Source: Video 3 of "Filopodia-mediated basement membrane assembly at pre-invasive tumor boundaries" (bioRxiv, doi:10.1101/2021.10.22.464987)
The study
The authors use MCF10DCIS.com cells, a human breast cell line that models ductal carcinoma in situ, to ask what the filopodia-inducing motor protein Myosin-X (MYO10) does in early breast cancer. They compare control cells (shCTRL) with cells in which MYO10 is silenced by shRNA (shMYO10).

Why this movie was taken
Two cell lines, one of them GFP-positive, were mixed 50/50 and left to migrate as a sheet in a circular invasion assay under a fibrillar collagen gel. Left column: shCTRL + shCTRL, one of them GFP-positive. Middle: shCTRL + shMYO10, GFP in shCTRL. Right: shCTRL + shMYO10, GFP in shMYO10. Top row: fluorescence, with all cells magenta (probably lifeact-mRFP, an F-actin marker these lines carry) and GFP cells green. Bottom row: thresholded GFP-positive area (green) and leading edge (magenta line). Spinning-disk confocal, 20x, one image every 10 min; the clock runs from 00:00 to 17:30 (h:min). Scale bar 250 µm.

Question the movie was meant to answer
How are the two cell populations in each mix distributed within the migrating sheet over time, including at its leading edge?

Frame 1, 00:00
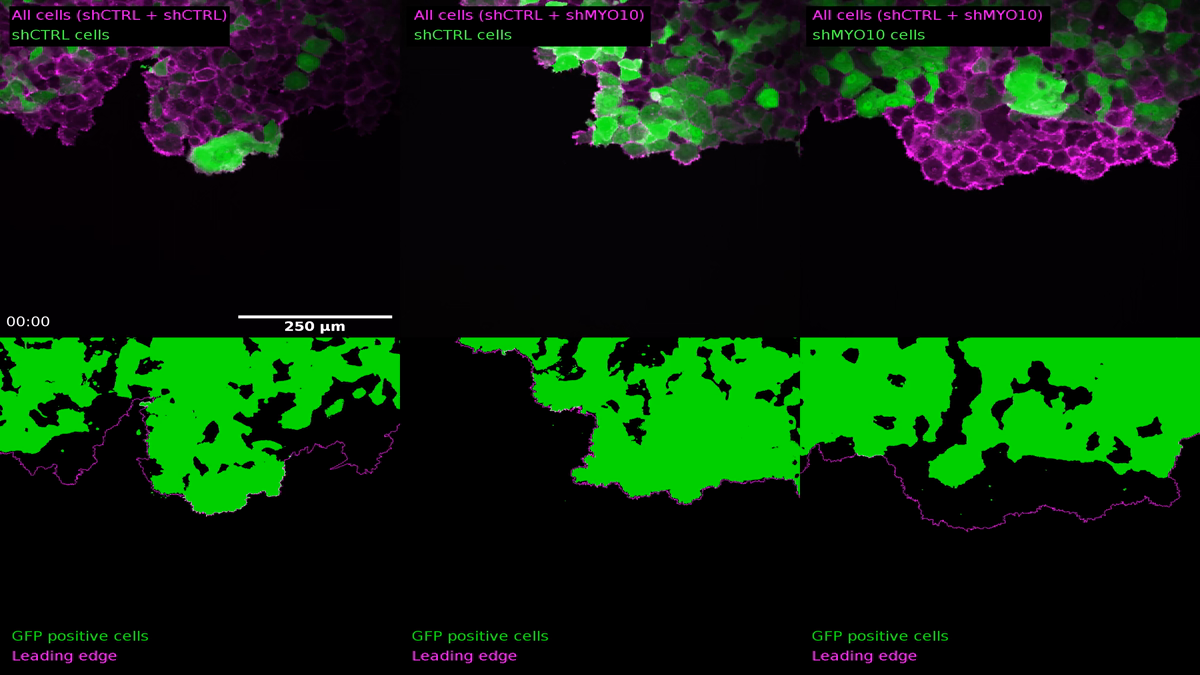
These sheets are DCIS-like breast carcinoma cells moving together into free space under fibrillar collagen. The cells stay joined to their neighbours, and in such sheets the edge cells typically extend actin-driven protrusions, grip matrix through integrins and pull on the followers. In other work, MYO10 walks along bundled actin to filopodium tips, where it helps activate integrins rather than carrying them there (PMC8456781), so losing it should weaken how an edge cell probes and holds collagen. Mixing control and MYO10-silenced cells asks whether that deficit changes a cell's place in a shared sheet; the control-only mix and the GFP swap test for chance and label effects.

The cells are packed in cohesive, cobblestone-like sheets outlined by cortical F-actin, with cell-free space ahead. The two mixed sheets already differ by genotype at their fronts: GFP-positive shCTRL cells, some of them dim, occupy nearly all of one edge, while in the reciprocal mix a rim of GFP-negative, presumably shCTRL, cells a few rows deep lies ahead of most shMYO10 cells. A few shMYO10 cells do touch free space, in a notch on one flank of this rim and at its far flank. In the control-only sheet, GFP cells tip one bulge and GFP-negative cells hold much of the remaining edge. Controls may have sorted forward before filming, but one frame cannot exclude uneven seeding. GFP brightness varies widely, so the thresholded area probably overstates GFP-positive territory where dim cells or blur are included.

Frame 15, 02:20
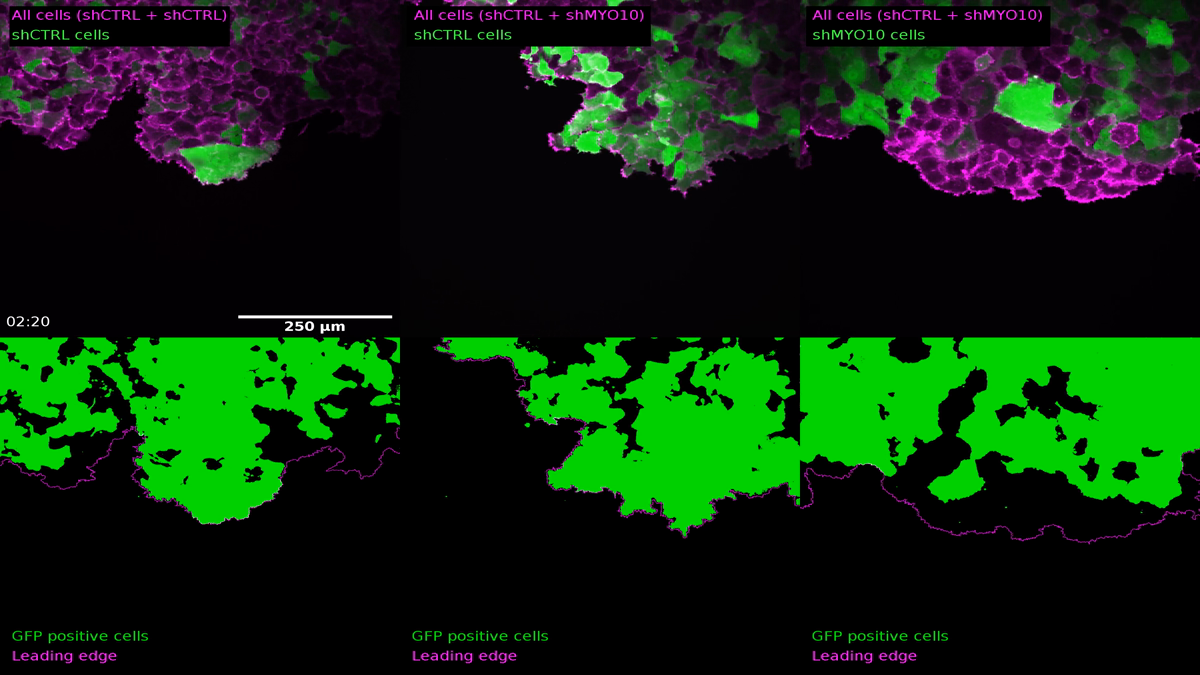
All three sheets are creeping forward as cohesive epithelia, with cells largely holding their relative places. The most advanced tips gain roughly 15-20 µm in the control-only sheet and in the mix with GFP-positive shMYO10, but about 50 µm where shCTRL cells carry GFP. There, the once fairly straight control-rich edge breaks into jagged protrusions and also spreads sideways, probably as edge cells gain traction on collagen and pull on their followers. Tips exaggerate the difference, though: away from its original tip, much of the reciprocal rim moves out by about 40 µm and evens up the front. One local front per mix cannot make any of this a genotype effect.

In the reciprocal mix, the GFP-negative rim moves outward and widens sideways while the shMYO10 cells follow at a similar distance, without breaking through its centre. A few shMYO10 cells still touch the edge in the notch, so exclusion is incomplete. These cells clearly still migrate or are carried forward by neighbours; the initial arrangement is being maintained rather than newly sorted. In the control-only sheet, the GFP cells at the tip reshape into a broad wedge but keep the lead.

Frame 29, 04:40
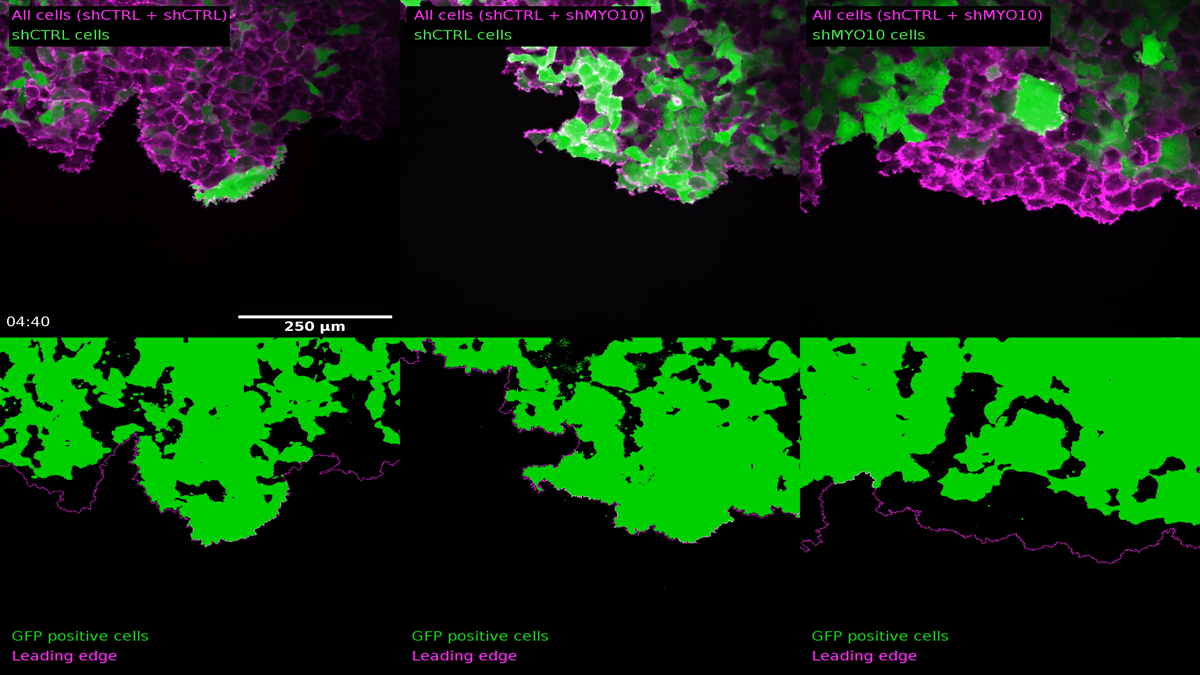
The sheets keep advancing as connected tissues, but the fast tip in the mix with GFP-positive shCTRL cells has slowed to roughly 10-15 µm, against about 35 µm at the other tips. Its jagged prow fills into a blunt, still control-rich front, so its earlier burst was probably a passing local push rather than a genotype-specific speed.

In the reciprocal mix, GFP-negative cells still lead and most shMYO10 cells follow. On the rim's far flank, GFP-negative cells close in front of the shMYO10 cells that had bordered free space there. The few shMYO10 cells that still reach the edge sit in a notch that gains only about 10-15 µm, while GFP-negative lobes lengthen on both sides and narrow it. Weaker matrix grip by shMYO10 edge cells could explain this, but the control-only sheet's cleft also lags its tips, so tissue tension or geometry could too. A very large, bright shMYO10 cell or patch holds its depth as the rim ahead of it moves on.

In the control-only sheet, the GFP cells flatten into a fringed crescent spread along the edge and still hold the tip, with GFP-negative neighbours directly behind and beside them.

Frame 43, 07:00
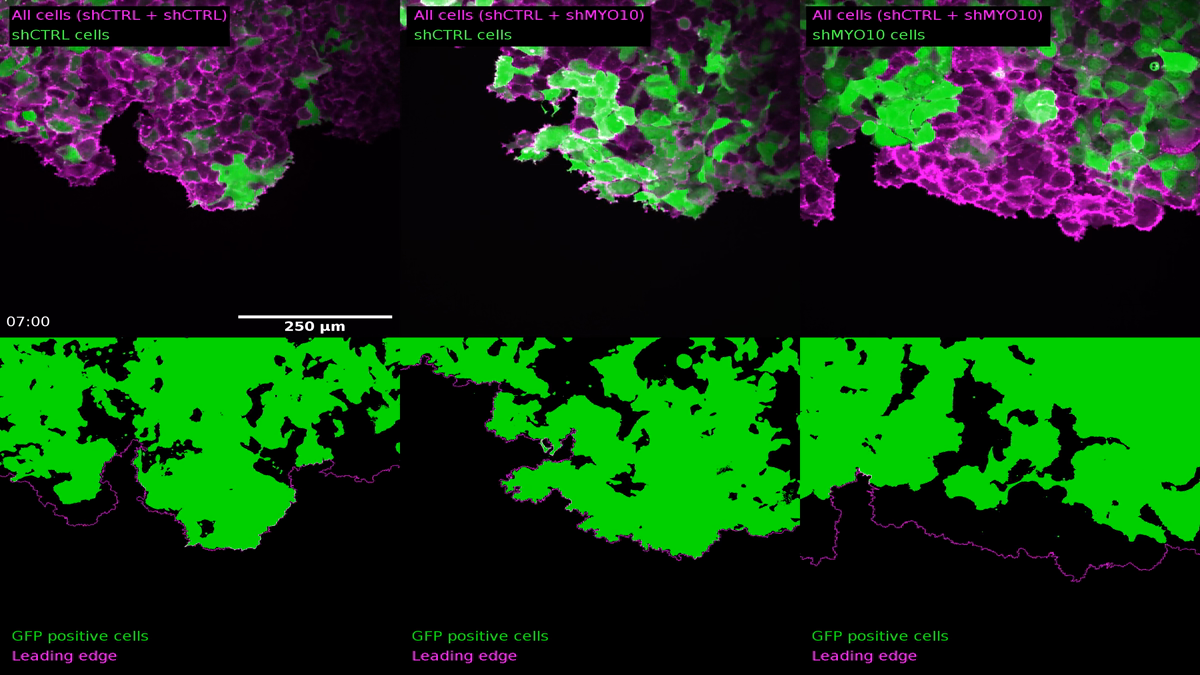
A giant shMYO10 cell enters mitosis and divides, apparently into three. The large bright object proves to be one cell: from about 05:20 it rounds up inside a smooth ring of cortical F-actin, its footprint falling from nearly 6,000 to about 1,500 µm² by 06:30, and at 06:40-07:00 F-actin-rich furrows cut it into about three lobes meeting in a Y. Its size suggests a polyploid cell, and extra centrosomes alone could give a multipolar division; in HeLa and MDA-MB-231 cells MYO10 knockdown also raises the frequency of multipolar spindles (PMC12121739). One division cannot tell these apart, and no spindle is labelled.

In the reciprocal mix the GFP-negative, presumably shCTRL, tip gains about 27 µm. The rim's lead over shMYO10 cells widens mainly ahead of this rounding cell; beside the notch it stays about constant, and on the far flank shMYO10 cells move up with the rim. GFP-negative cells also occupy a broad corridor between shMYO10 groups, and the notch where shMYO10 cells meet the edge stays put.

GFP-positive shCTRL cells keep their front, advancing about 25 µm and extending sideways lobes that narrow the bay between them. In the control-only sheet, the main tip gains only about 5 µm, against roughly 25 µm in the smaller lobe, and its GFP crescent bunches into a branched patch that now shares the tip with GFP-negative cells.

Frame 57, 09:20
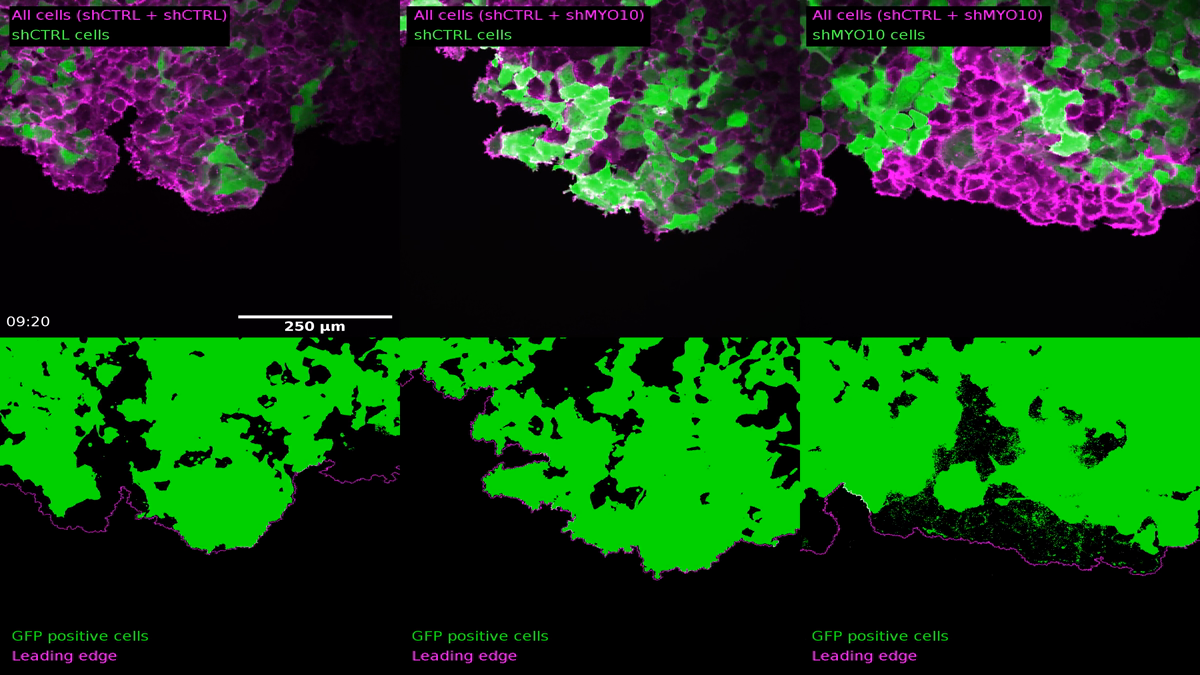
The mixed rim and the control-only sheet now remodel their edges more than they invade. In the reciprocal mix the GFP-negative, presumably shCTRL, prow pushes out another 10 µm by 07:40, then drops back 20-25 µm around 08:10 as its lead cell is drawn into the row behind, leaving a broad, smoother front. Edge cells probably lose grip on collagen locally and are pulled back by junctional tension.

The notch has begun to move: shMYO10 cells there advance roughly 20-30 µm and gain a short stretch of edge, and a large, GFP-dim shMYO10 cell reaches free space on the rim's far flank. MYO10 loss therefore does not abolish migration or bar cells from the edge, although controls still hold most of it. The sudden speckling of the GFP area over the rim is a threshold failure, not shMYO10 invasion. The three products of the giant shMYO10 cell respread within about 90 min, with F-actin borders between them, but stay behind the rim.

The GFP-shCTRL front remains mostly GFP-positive and gains about 35 µm, yet from about 07:30 a GFP-dim, F-actin-rich cell takes its leading corner and by 09:20 reaches furthest ahead; it may be shMYO10. In the control-only sheet the main tip nearly stalls, its two lobes close together across the cleft, and GFP-negative cells take the tip from the GFP patch, which splits in two behind them. Control cells can thus lose the lead without any MYO10 difference.

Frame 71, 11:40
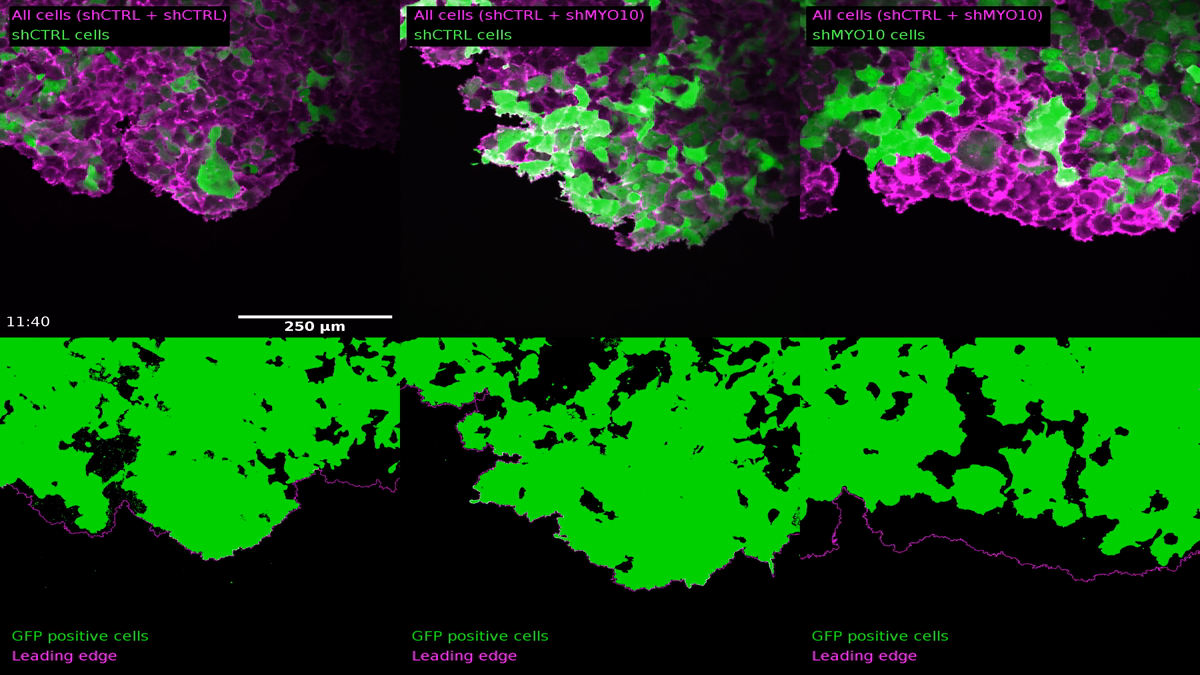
The sheets now exchange neighbours more than they advance, with tips gaining about 10 µm in the control-only sheet and in the reciprocal mix and a little under 20 µm in the mix with GFP-positive shCTRL cells. In the reciprocal mix, the GFP-negative rim still leads, but its side corner slips back about 5-10 µm while parts of its middle move out 20-25 µm, so traction is probably shifting among edge cells.

Behind this rim, the compact shMYO10 cluster beside the notch loosens into strands with GFP-negative cells between them, which makes tight like-to-like adhesion a less convincing explanation for their rear position. Of the giant cell's three products, the two at the back lose the F-actin border between them by about 10:30, so they have either fused again after incomplete cytokinesis or slid over each other. The front one thins into a stalk ending in a bulb, pushed forward between GFP-negative neighbours. MYO10-depleted cells can therefore still protrude, but this one does not reach the edge.

Control GFP cells now lose their last hold on the edge at the control-only tip, drawing together into a tailed patch behind a GFP-negative row. The GFP-dim cell, possibly shMYO10, stays at the leading corner of the GFP-shCTRL front as that corner slides sideways, so edge occupancy is biased rather than fixed.

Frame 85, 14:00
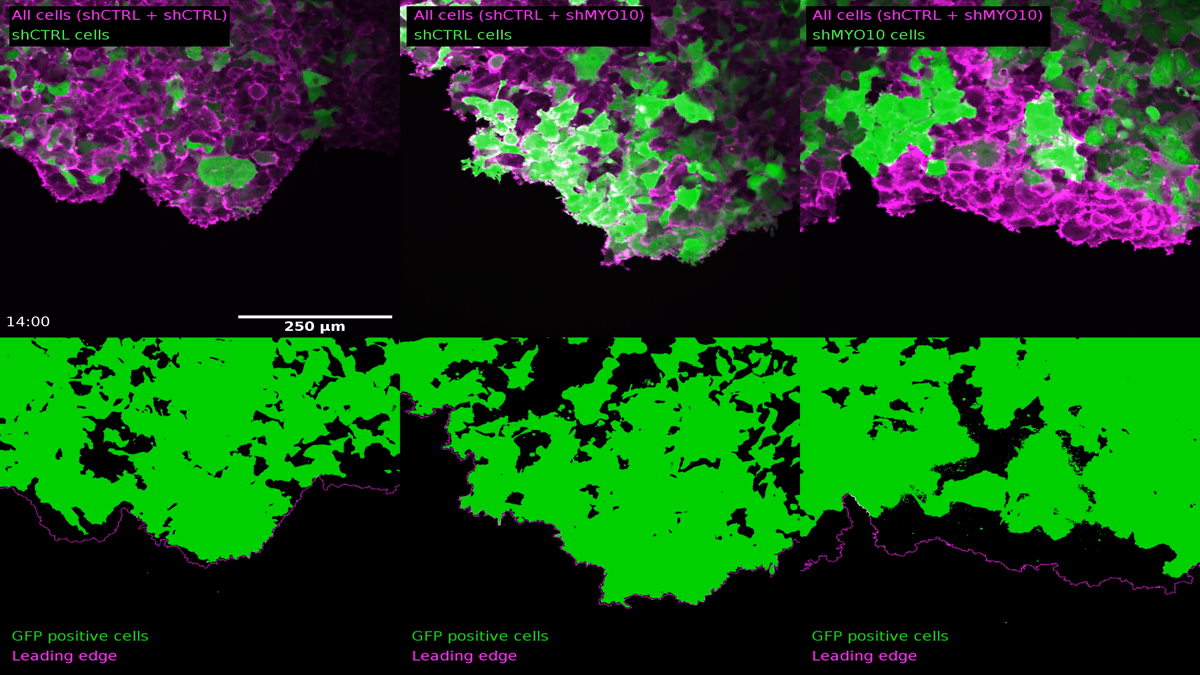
The control-rich front is still led at its corner by a GFP-dim cell. In the mix with GFP-positive shCTRL cells, the tip gains about 30 µm, and the GFP-dim or negative cell with strong F-actin reaches ahead on a thin process, while bright GFP cells hold the flank and fill the bay beside it. If that cell is shMYO10, it can lead locally for hours; it could also be a weakly labelled control, and the threshold would hide the difference.

In the reciprocal mix, the GFP-negative rim keeps its lead but advances unevenly, by about 20-35 µm on its far side while parts of its middle stay level. The shMYO10 strands draw together into a compact block near the notch, so like-to-like cohesion becomes plausible again. The front daughter of the giant shMYO10 cell moves its body along the process: the stalk breaks up around 12:40, then the cell fills out as a second lobe where the bulb had been by about 13:30. This is real forward movement between GFP-negative cells, though it still ends behind the rim.

The control-only tip gains about 10 µm, and its GFP patch loses its tail and rounds up behind GFP-negative neighbours.

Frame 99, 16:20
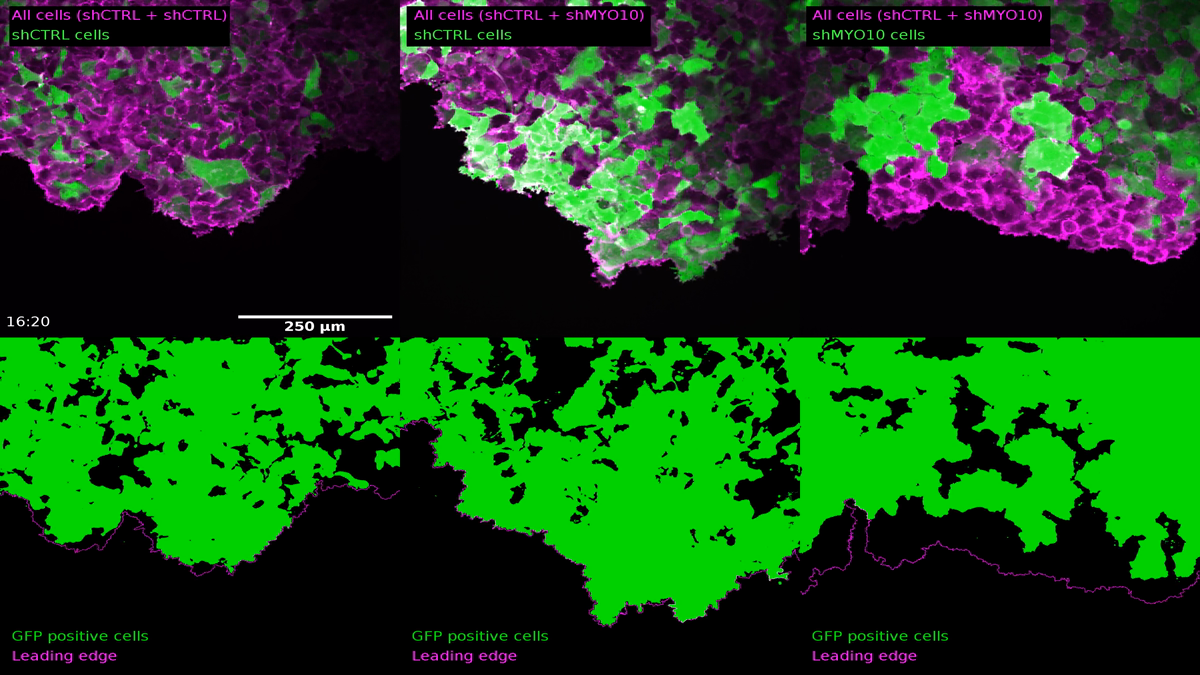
The control-rich front is now splitting into two leader-like prongs instead of advancing as one edge. In the mix with GFP-positive shCTRL cells, the corner headed by F-actin-rich, GFP-dim cells and a second, clearly GFP-positive point each gain about 30 µm, while the edge between them moves only about 10 µm. GFP-positive control cells can therefore lead here as well as the GFP-dim ones. The prongs probably have the better collagen grip, while junctional tension holds the edge between them.

In the reciprocal mix, the GFP-negative rim gains about 20-25 µm on its far side but mostly 5-15 µm through its middle, with almost no gain at the indentation on the notch side. The shMYO10 block beside the notch also draws inward, and GFP-negative cells now cover more of its front. The giant cell's products spread instead of gaining ground: by about 15:00 they are two broad polygons with a clear border, their combined footprint growing by about a quarter while their depth stays the same.

The control-only tips gain about 15 µm, and their GFP patch flattens along the edge but stays behind it.

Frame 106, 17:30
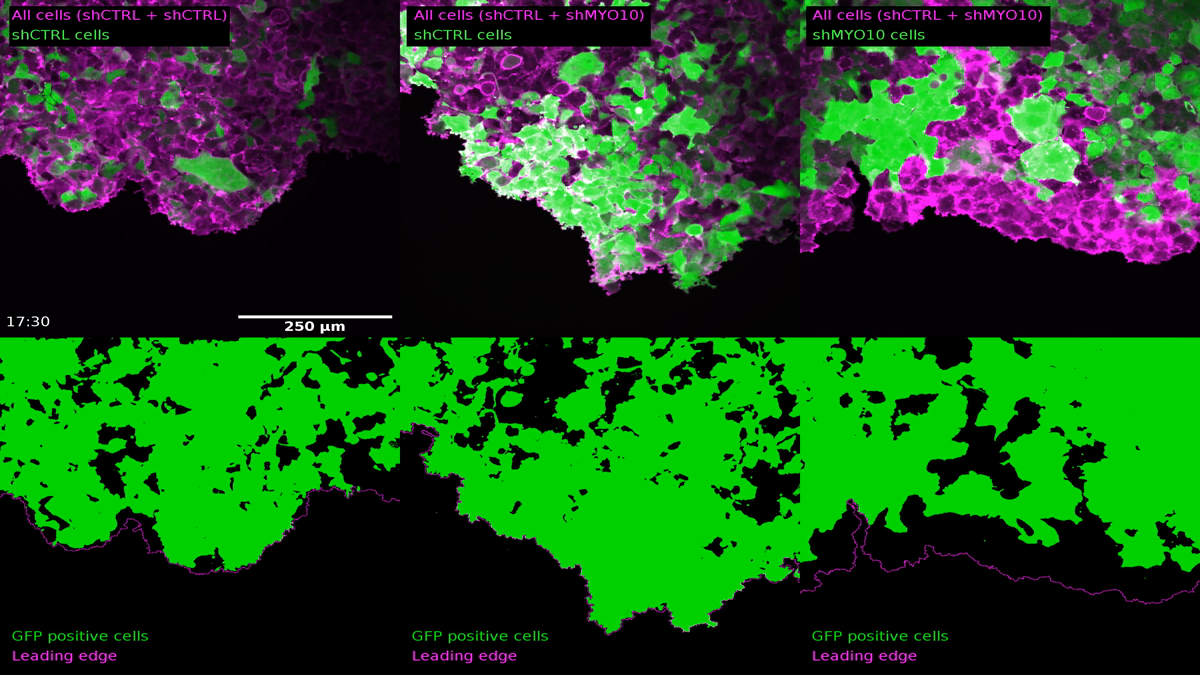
The sheets finish by holding their arrangement: control-marked cells still dominate one front, while GFP-negative, presumably shCTRL, cells still screen most shMYO10 cells from the other. In the mix with GFP-positive shCTRL cells, both prongs advance about 15 µm and the edge between them follows by about 10 µm, so leaders and followers remain coupled.

In the reciprocal mix, the GFP-negative rim gains almost nothing at its tip, but its indentation sharpens and shifts toward the notch as the corner group pushes slightly outward. That group and the opposite GFP-negative lobe almost meet, narrowing the notch from about 20 to 10 µm and nearly sealing the shMYO10 cells at its base away from free space. A shMYO10 cell at the front of the block edges about 10 µm into the rim without reaching that space. The giant cell's products remain two polygons meeting at a waist.

The control-only tips barely move. The bias favours controls under both labels, probably through stronger collagen engagement, but it was present at the first frame, so the movie shows its persistence better than its origin.

